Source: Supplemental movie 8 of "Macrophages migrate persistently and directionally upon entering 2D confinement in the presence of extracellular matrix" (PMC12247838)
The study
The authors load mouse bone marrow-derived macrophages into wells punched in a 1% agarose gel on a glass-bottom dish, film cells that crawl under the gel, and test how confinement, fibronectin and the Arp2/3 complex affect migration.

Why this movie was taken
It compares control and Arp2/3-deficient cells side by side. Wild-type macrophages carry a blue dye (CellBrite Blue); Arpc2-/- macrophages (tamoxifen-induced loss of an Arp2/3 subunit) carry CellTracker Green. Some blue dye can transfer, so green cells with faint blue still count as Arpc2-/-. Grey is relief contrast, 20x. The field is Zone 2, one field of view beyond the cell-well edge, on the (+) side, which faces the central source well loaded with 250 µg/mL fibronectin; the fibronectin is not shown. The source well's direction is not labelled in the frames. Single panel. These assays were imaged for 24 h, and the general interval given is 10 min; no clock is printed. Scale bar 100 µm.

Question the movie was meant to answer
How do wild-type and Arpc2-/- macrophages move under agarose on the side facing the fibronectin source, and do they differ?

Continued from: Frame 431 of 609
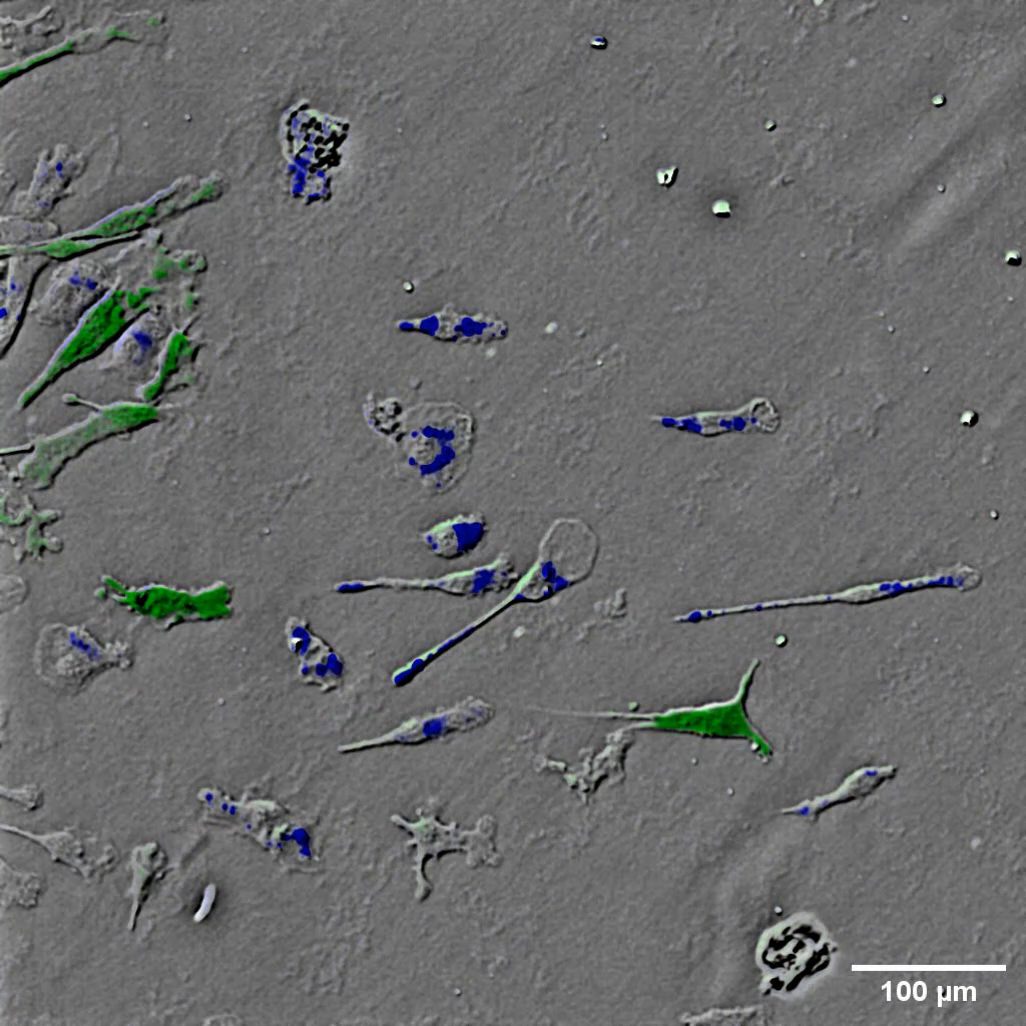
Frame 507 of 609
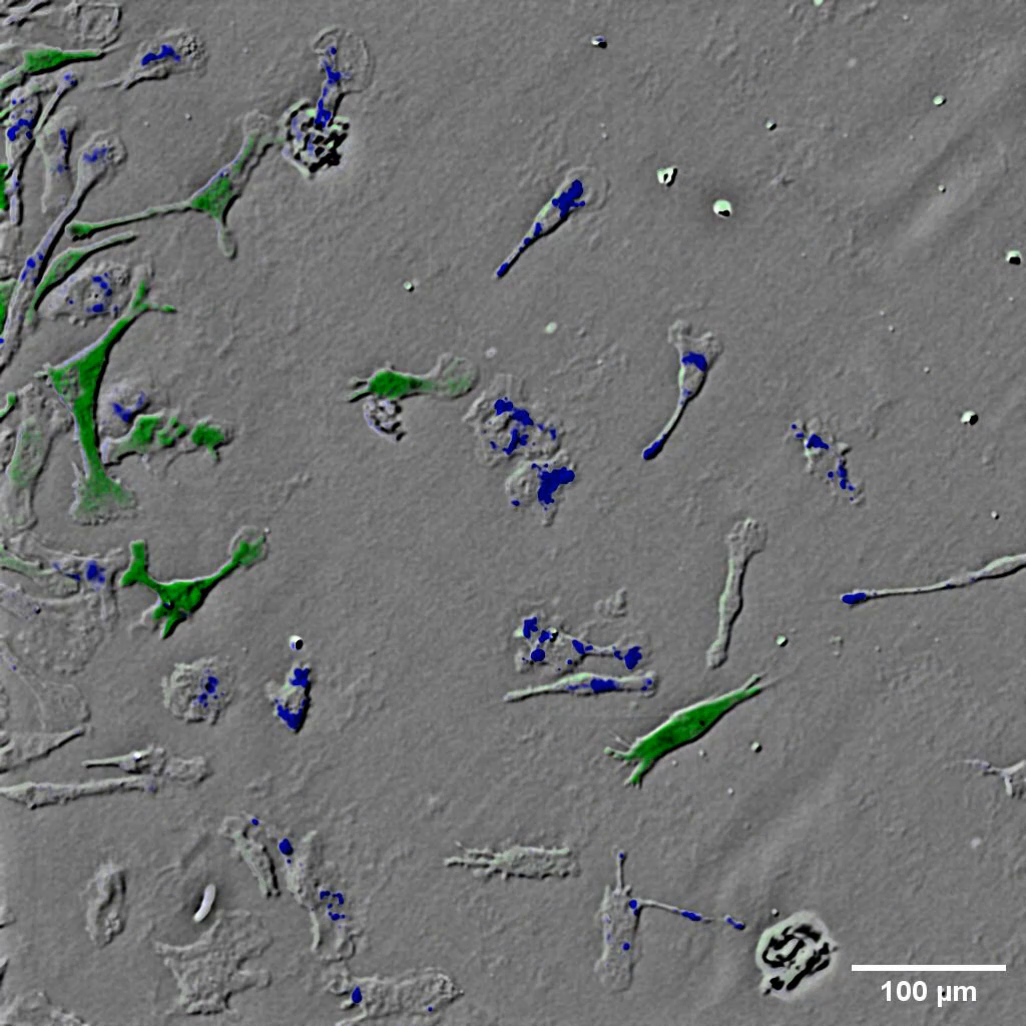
Macrophages without Arp2/3 can still travel far here, but some lose direction. The formerly three-armed Arpc2-/- cell pushes its front about 80 µm outward, then gives it all back, ending slightly behind its start with spiky arms facing the entry side. An unlabelled cell follows close behind, touching its rear repeatedly before the reversal. The new side spike sprouts next to that contact as the unlabelled front presses on it, so the neighbour may have triggered the turn; it then passes on. Near the entry side, two other Arpc2-/- cells make little net progress; one stretches to about 135 µm between opposed fronts, probably still a tug-of-war.

Another Arpc2-/- cell covers about 140 µm. It rounds up against a small clump, then repolarises past it. A neighbour inflates a smooth, dye-poor front about 45 µm wide that lasts roughly 10–30 min, perhaps pressure-driven. The breakaway wild-type cell's similar front collapses at least as fast, so such fronts are not a mark of Arp2/3 loss.

Wild-type cells also differ. The farthest advances its tail about 110 µm as its front exits, so its lagging rear was freed. Two others move about 190 and 100 µm, each nearly as far sideways as outward. The breakaway cell instead contracts back, extends and reverses again. Outward steering remains unproven, and many newcomers carry too little dye to assign a genotype.

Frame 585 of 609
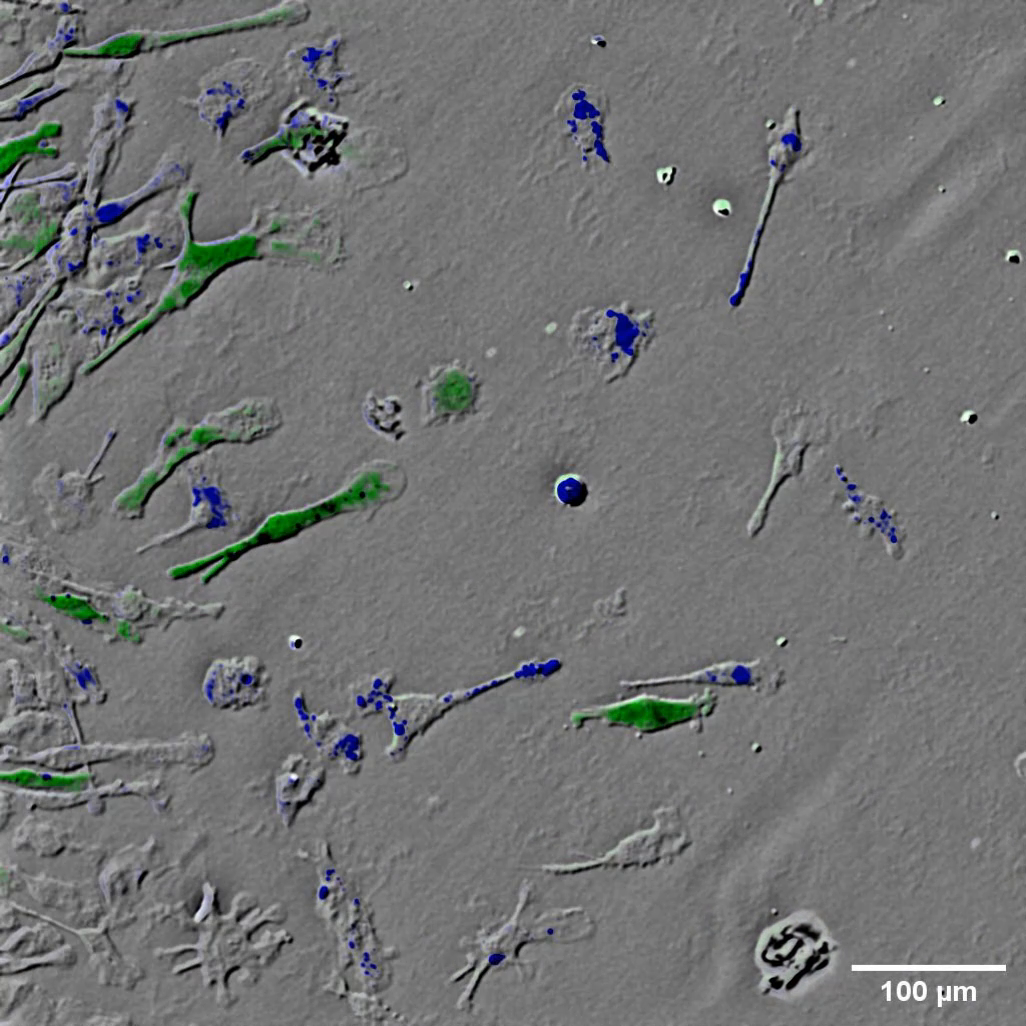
Several Arpc2-/- macrophages near the entry side now settle on one front and advance, which argues against a general failure to hold direction. The cell stretched between opposed fronts releases the lower one early, and its body then moves about 115 µm behind a broad, dye-poor sheet. A three-armed neighbour becomes a rod and pushes its front about 95 µm outward, but its forked tail lags and it reaches roughly 160 µm long: rear release, probably myosin-driven, still limits it. A third passes beneath the upper clump and spreads a thin front beyond it. Yet another Arpc2-/- cell loses its smooth front after a short advance and becomes a flat, round cell; it stretches sideways once, then rounds again without moving off. The farthest only reorients with little net travel.

Wild-type cells diverge as well. A spindle glides about 75 µm past that farthest Arpc2-/- cell, another goes about 160 µm mostly sideways, and one retreats roughly 100 µm toward the entry side. One draws in to a flat disc over about an hour, then snaps into a 20 µm sphere within ten minutes, from mitotic rounding or death. Fibronectin steering remains unproven.

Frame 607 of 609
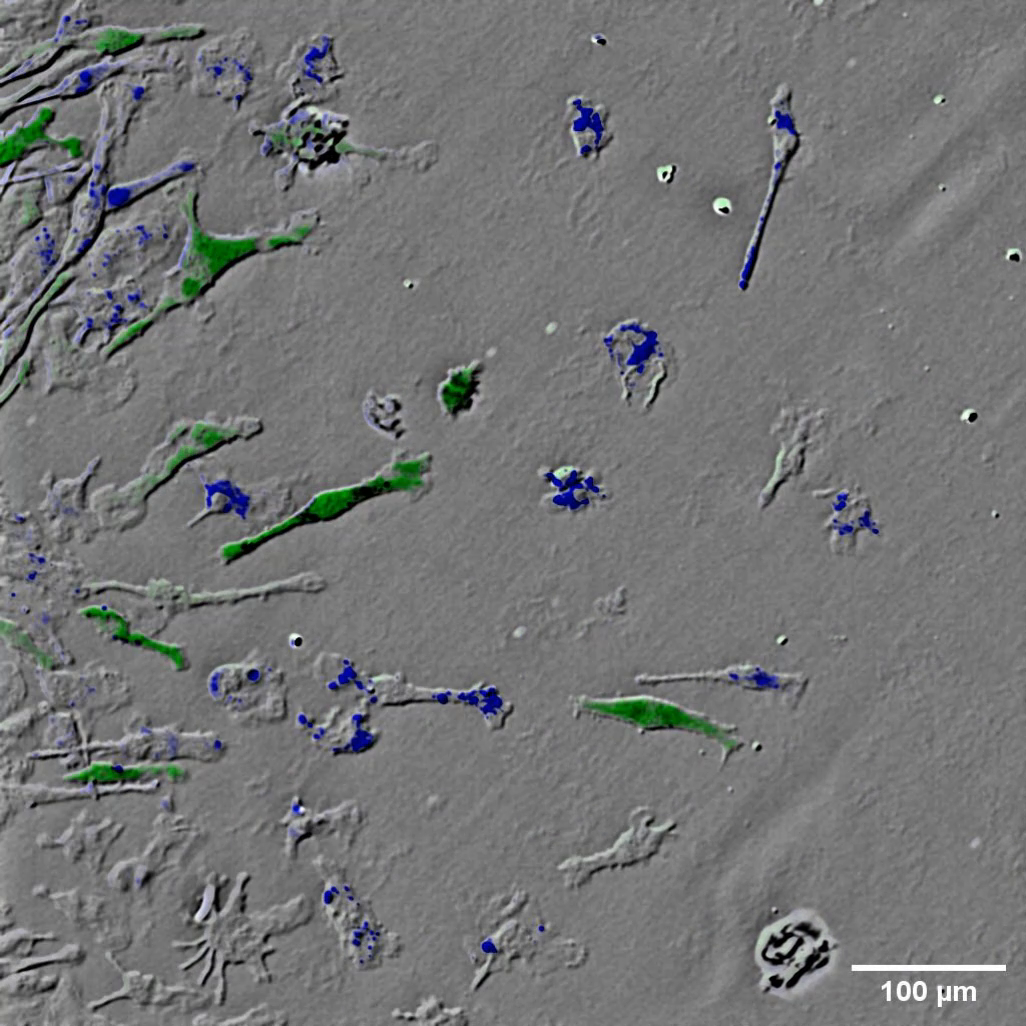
One macrophage of each genotype now appears to go through mitosis, while most others hold or lose ground. The wild-type cell stays a sphere for about 20 min, then elongates, narrows at a waist and respreads as two unequal lobes. The stalled Arpc2-/- cell tightens into a smooth sphere within ten minutes, holds it for about 20 min, becomes two-lobed with a cleft on each side, and respreads with a spiky edge. The same sequence at the same pace fits mitotic rounding followed by cleavage and makes death unlikely. Neither pair of daughters has separated and no DNA is labelled, so completed division is unproven; if it is mitosis, rounding up did not need Arp2/3.

The long Arpc2-/- rod advances its front only about 15–20 µm while its forked tail resolves and moves up about 35 µm: rear release, probably myosin-driven, is catching up. Broad thin fronts do not last in two other Arpc2-/- cells; each collapses to a narrow arm, perhaps because no branched network sustains it, though wild-type fronts have collapsed too. A third pulls in its long process by about 70 µm. A wild-type cell also withdraws its front about 40 µm, so genotype alone does not predict persistence.

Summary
Macrophages colonise an initially empty confined space by pushing a front between glass and agarose and then freeing their rear. Published work assigns broad lamellipodia to Arp2/3-branched actin and rear release largely to myosin II; neither protein was imaged here.

The file holds 142 distinct images, each repeated about four times. At the stated 10 min interval they span 23.5 h, so faster events are not resolved.

Frame 1 shows no clear migrating cells. Two probable wild-type pioneers have entered by frame 79 (~3 h). An Arpc2-/- lobe follows about 45 min behind the first of them, withdraws, and Arpc2-/- cells are established by frame 155 (~6 h). Through frame 277 (~11 h), Arpc2-/- cells form spikes and competing arms, yet move as whole cells once one front wins. Wild-type cells disperse deeper by frame 353 (~14 h), and one pushes its front out across the far side near frame 470 (~18 h). By frame 607 (~23.5 h) the entry side is crowded, both genotypes are scattered inward, and many cells carry too little dye to assign.

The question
The movie answers this partly. Both genotypes invade under agarose from one side, so Arp2/3 loss does not prevent confined migration (frames 155–277). Wild-type cells enter slightly earlier and reach farther; the deepest Arpc2-/- front reaches about 580 µm near frame 469, then falls back. Arpc2-/- cells more often look spiky or multi-armed and reverse (frames 169, 353, 507), but smooth fronts and sustained runs also occur (199, 431, 585), and wild-type cells reverse too. Arp3-deficient fibroblasts likewise keep near-normal speed but hold direction poorly [PMC7882613]. The difference here is a tendency from few cells.

Steering by fibronectin is not shown: the source is unmarked, and outward spread could be dispersal from a crowded edge. In the companion film of the side facing away from the source, cells also spread outward and wild-type dye again lies deeper at the end (median about 310 versus 190 µm; here about 220 versus 135 µm). The wild-type lead is therefore not specific to the fibronectin-facing side, though this compares one film per side.

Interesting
1. Arpc2-/- bodies often stall until competing arms or a long tail let go (frames 199–277, 585–607). Front selection and rear release may limit their travel. Confidence is moderate, since wild-type cells also fork and stretch. Track front and rear separately, image myosin II and paxillin, and apply graded blebbistatin.

2. Both genotypes throw out smooth, dye-poor, round fronts that vanish quickly: about 37 µm wide in a wild-type cell (frame 431, gone by 435) and about 45 µm in an Arpc2-/- cell (481–487, gone by 491). Blebs in a companion 10 s film of an Arpc2-/- cell are much smaller and change within about a minute, so simple blebbing may not explain these. Confidence is high for the behaviour and low for the cause. Film both genotypes at 10 s intervals with F-actin and membrane markers, then inhibit formins or contractility.

3. One cell of each genotype became a sphere for 20–30 min, developed two lobes and respread (frames 585–607), as in mitosis with cleavage. Arpc2-deleted fibroblasts can leave mitosis without dividing and with doubled chromatin [PMC9907832], so the Arpc2-/- cell may not complete division. Confidence is high for respreading and moderate for mitosis. Film H2B and tubulin reporters longer, then count nuclei by genotype.

